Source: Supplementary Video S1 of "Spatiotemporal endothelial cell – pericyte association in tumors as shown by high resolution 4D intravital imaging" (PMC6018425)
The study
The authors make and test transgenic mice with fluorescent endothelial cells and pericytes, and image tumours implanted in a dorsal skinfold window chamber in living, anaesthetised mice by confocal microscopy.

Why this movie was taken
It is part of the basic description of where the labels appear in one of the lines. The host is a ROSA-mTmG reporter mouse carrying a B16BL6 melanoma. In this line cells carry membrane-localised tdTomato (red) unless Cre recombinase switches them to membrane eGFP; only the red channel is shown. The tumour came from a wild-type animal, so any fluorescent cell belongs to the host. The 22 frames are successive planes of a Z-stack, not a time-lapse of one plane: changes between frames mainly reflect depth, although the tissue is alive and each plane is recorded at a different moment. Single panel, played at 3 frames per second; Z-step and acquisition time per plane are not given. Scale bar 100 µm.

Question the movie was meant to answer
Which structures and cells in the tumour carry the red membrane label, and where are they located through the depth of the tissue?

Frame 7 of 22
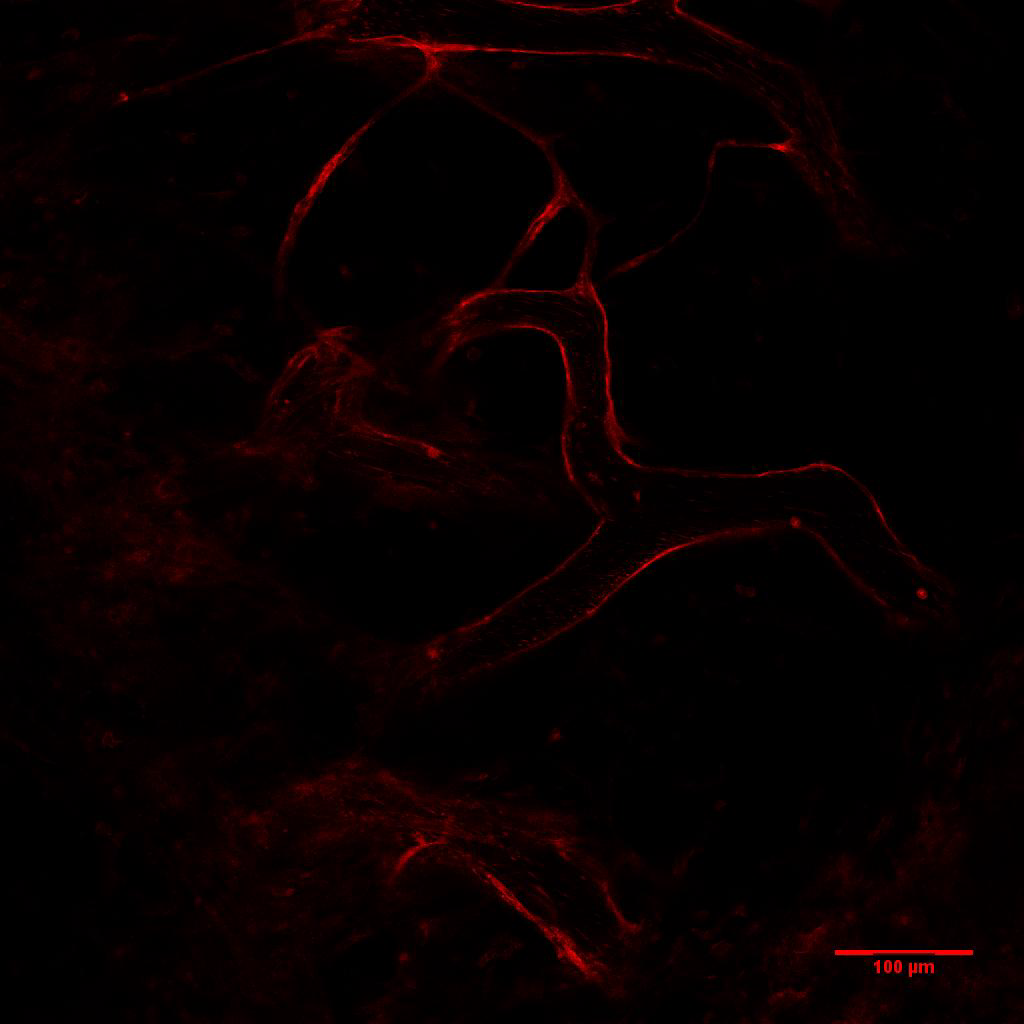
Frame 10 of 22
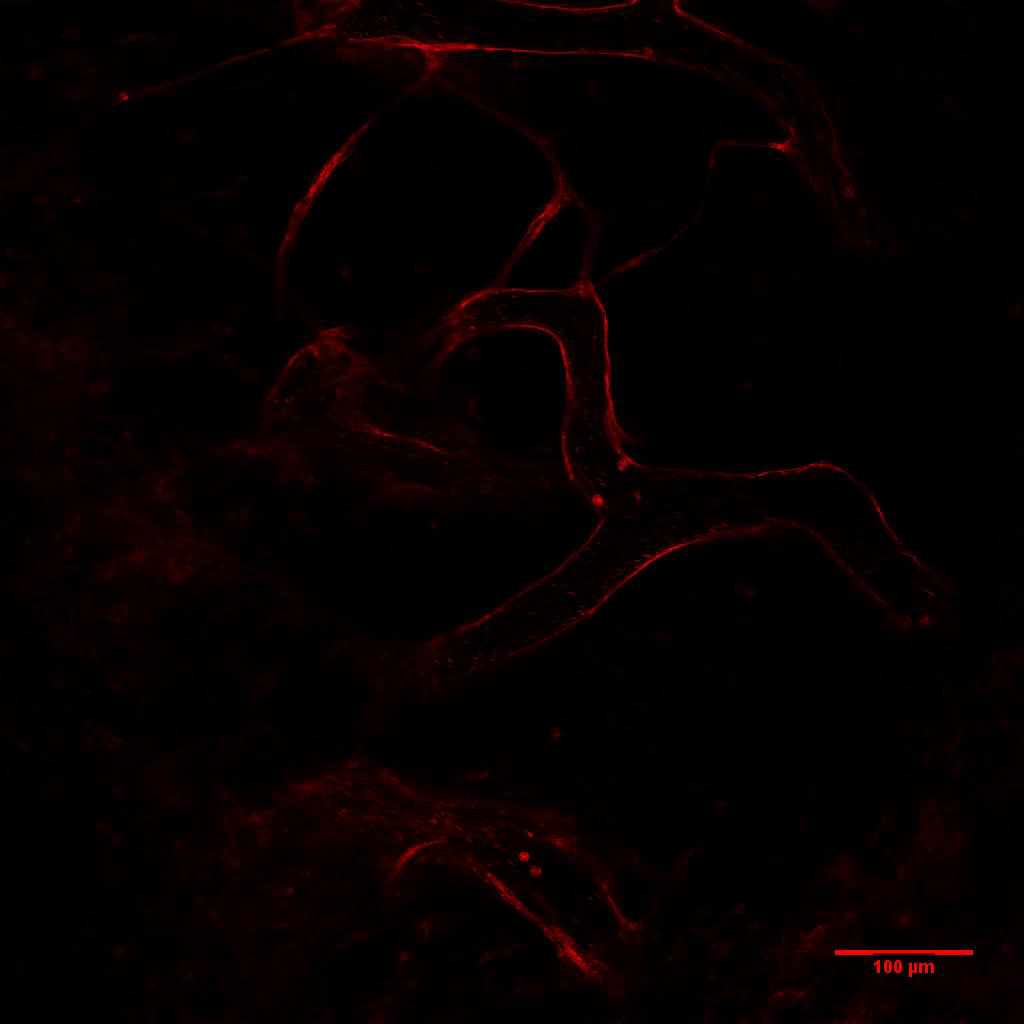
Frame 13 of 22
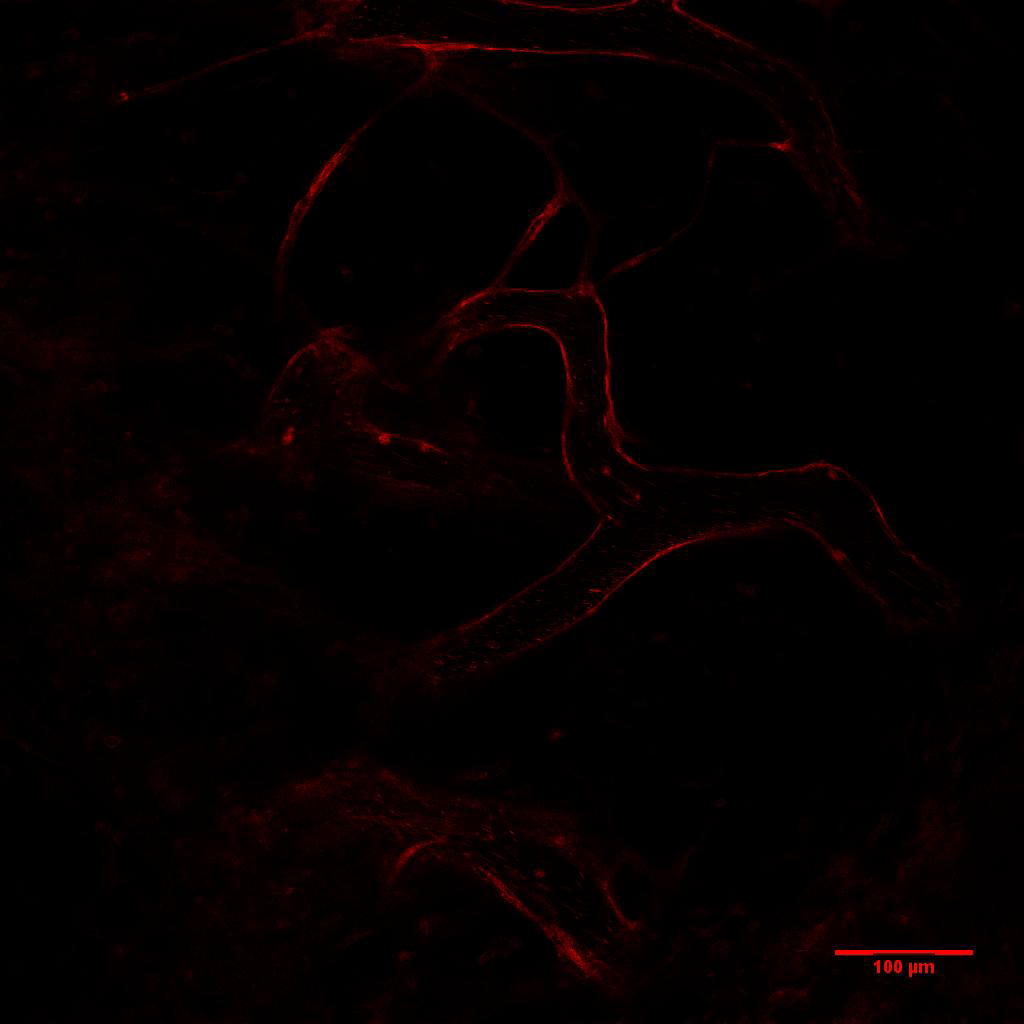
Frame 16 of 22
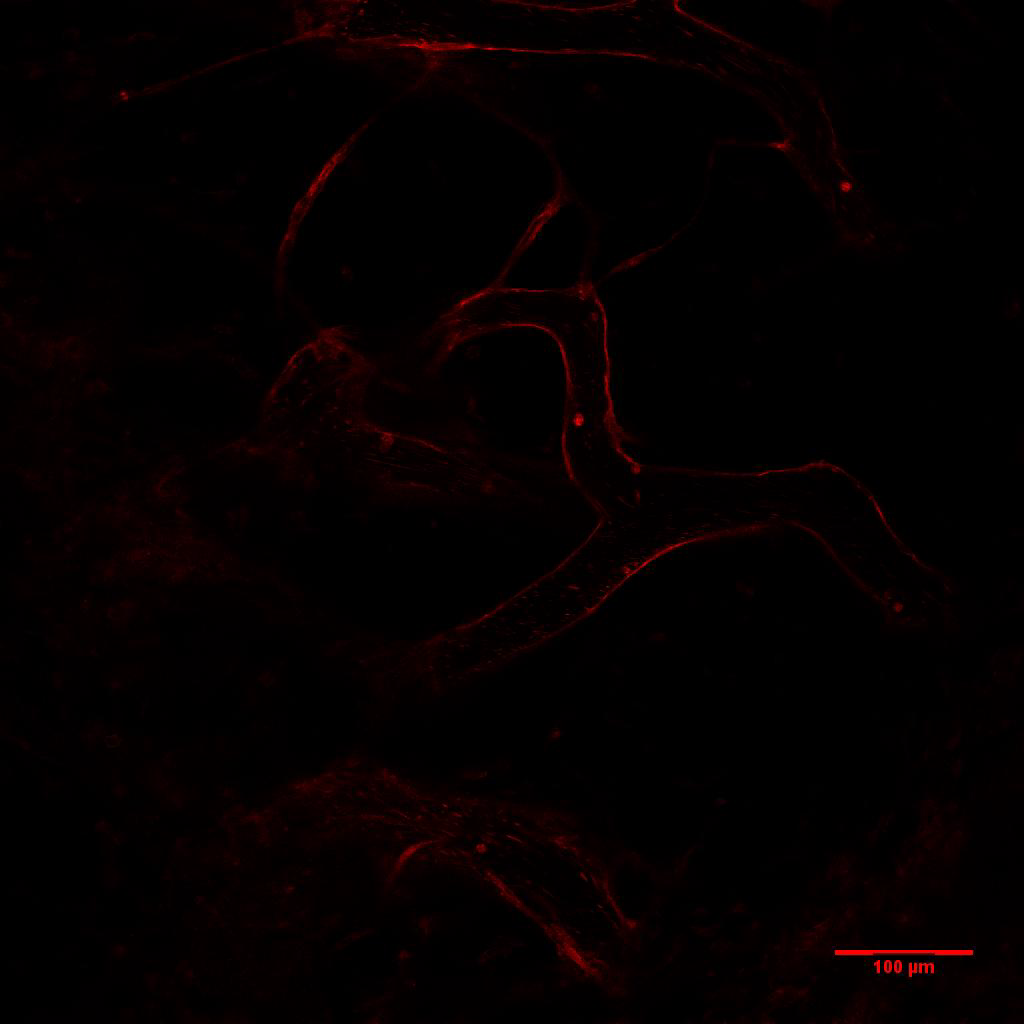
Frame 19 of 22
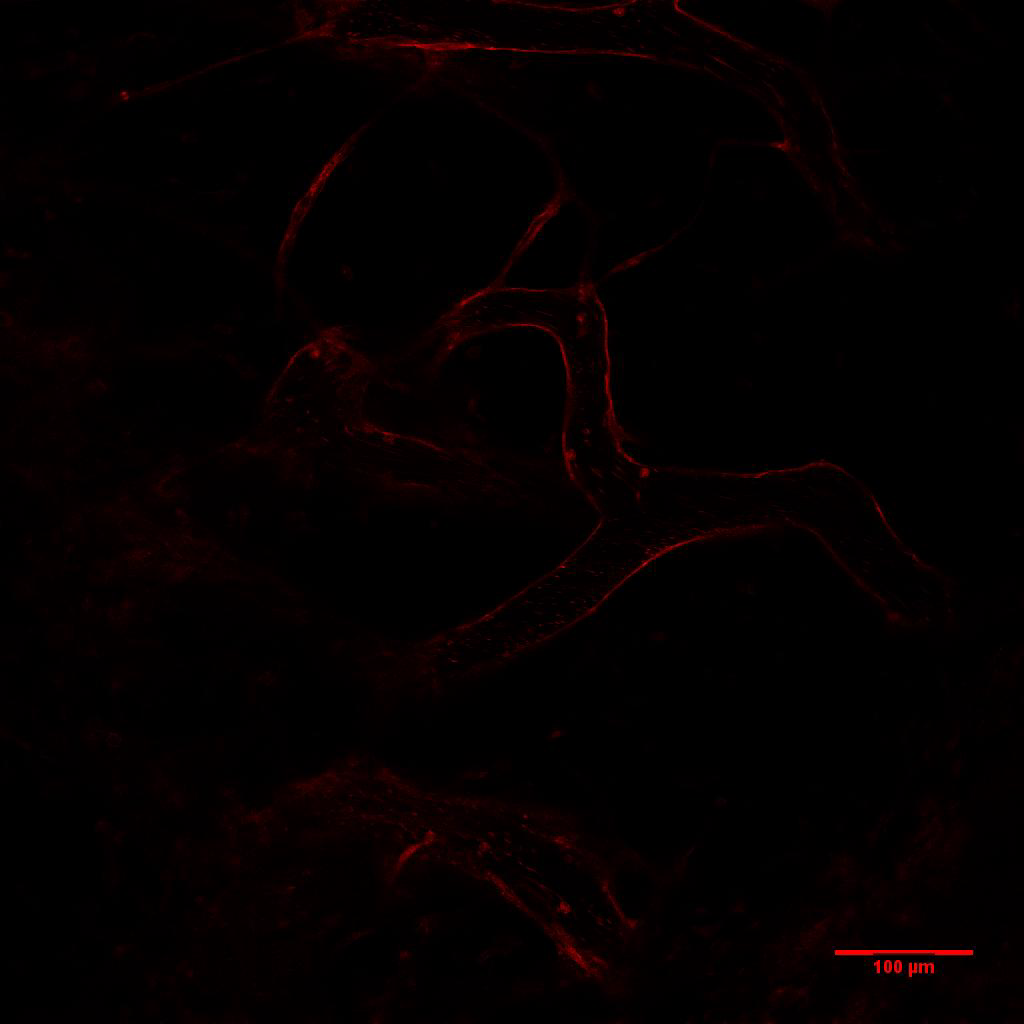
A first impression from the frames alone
Rounded blood cells are held for many planes, then lost, while neighbours pass within one plane. Seen: in the lowest vessel one rounded cell keeps its place in frames 8–14 and a second does so from 14 to about 20. In the left vessel a cell stays against the wall in frames 13–20, moves only about 5 µm, and is gone in 21 while the wall beside it stays sharp. Each dims steadily, as one bleaching cell would, while other cells appear and vanish around it. Established: leukocytes adhere to and crawl on activated endothelium, and tumour endothelium often adheres them poorly. Inference: these are probably leukocytes arrested or crawling very slowly, then released. No marker identifies them and the plane interval is unknown, so dwell time in seconds cannot be given.

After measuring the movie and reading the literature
A few blood cells pause in tumour vessels
In one recording of a living mouse melanoma, three round blood cells, probably white blood cells, appear in two vessels, stay almost still for seven or eight successive images and then go, while most others are seen in only one image.

What cannot be tested comes first. The movie has no leukocyte marker, no plasma tracer and no time between images. Adhesion, identity and dwell in seconds therefore remain inferences, and the other three movies cannot repeat the case.

What is seen is clear. Red-labelled cells keep arriving in the tumour's vessels. Of 49 bright arrivals, 43 have gone from their place by the next image. Four remain, three of them clearly; the fourth is weak. The same measure retains five of five stationary tissue bodies. In the lowest vessel one round cell is present from frame 8 to 14, and another, 44 µm away, from 14 to about 20. A third sits on the wall of the left vessel from 13 to 20, and the wall remains when it is gone. Each moves only 5 to 8 µm. In a wider search the division is less sharp, with 11 of 49 intermediate, so slow movers may be among the rest.

Because the authors call this a Z-stack, a tall fixed object could in principle persist. Yet the two measurable vessels hardly change in width, and the regions still match after small drift is removed. The images behave nearly as a time series of one plane. Compression ghosts are excluded, since bright passing cells leave nothing behind.

The three cells dim from the moment they arrive. Bleaching of a freshly exposed cell is a fair account, but they fade faster than the five stationary bodies, so movement out of focus may contribute.

In this reporter mouse leukocytes and platelets are red and red cells almost are not (PMC8037568). A smooth body 5-7 µm across is therefore probably a leukocyte. Arrest at or near the wall is the best reading for these three, at about 65%. Idling in slow plasma is the main rival: neighbours vanish within one image and streaks cross the lumen, but a slow layer at the wall would look much the same. Wall contact is visible only for the third cell. Crawling is not shown. Release cannot be told from leaving the slice.

The source paper reports labelled circulating cells only. Its Fig. 1E does mark two round cells lying along a wall, in a still image, as "circulating". Adherent and rolling leukocytes in mouse tumour vessels have been measured with markers and timing (PMC6071013). The observation holds, the behaviour is ordinary, and little is left as new.

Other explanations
1. Cells idling in stagnant or very slow plasma, not adhering: 18%. For: no tracer, slow drift, and the blurred split at 8 px. Against: six of eight arrivals in the lower vessel vanish in one frame, some within 15-25 µm of A or B, and streaks cross the lumen.

2. Platelet clump: 6%. For: platelets carry the label. Against: smooth round body of constant width.

3. Fixed wall nucleus, process or pericyte body entering by depth: 6%. For: the authors' Z-stack label. Against: arrival at full brightness, nearly constant wall spacing, and loss with the wall unchanged.

4. Different cells stopping in turn at one spot: 4%. Against: monotonic dimming, whereas new arrivals are bright.

5. Compression or display effect: 1%. Against: a check.

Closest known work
PMC6071013 (opened, passages) is nearest. Antibody-labelled leukocytes in mouse tumour vessels are classed as rolling, adherent (stationary over 30 s) or crawling; non-rolling neutrophils were mostly fully adherent. Same behaviour; differs in tumour (CT-26, rhabdomyosarcoma), labels and known timing. What is left as new: only the sight of it in a B16BL6 tumour of an mT/mG mouse, without identity or time.

PMC8037568 (opened, passages): which mT/mG blood cells are red; no tumour.

PMC10119234 (opened, passages): tumour endothelium interferes with leukocyte adhesion; context.

PMC8517006 (opened, passages): same group's model, nanoparticle flow; no passage on arrested cells found.

PMC5742122 and PMC8485030: not opened, titles and openings only; monocyte crawling.

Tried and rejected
First arrival census (66) included wall points and used a tighter background check; replaced by the cleaned one of 49.

Widening the search to 8 px adds kept cases but also chance neighbours and wall.

Frame shuffling gave 24 long runs against 0.09 expected, but most start in frame 1 and are fixed tissue, so it is not used.

Wall tracking in the lower-left arm jumped between peaks and its spacing is not used.

Four trial bleaching references held no body.

The upper-wall candidate has unstable width (4.5-9.4 µm) and a neighbour, and is not counted.

A single exponential fitted the fading poorly, a double one well.

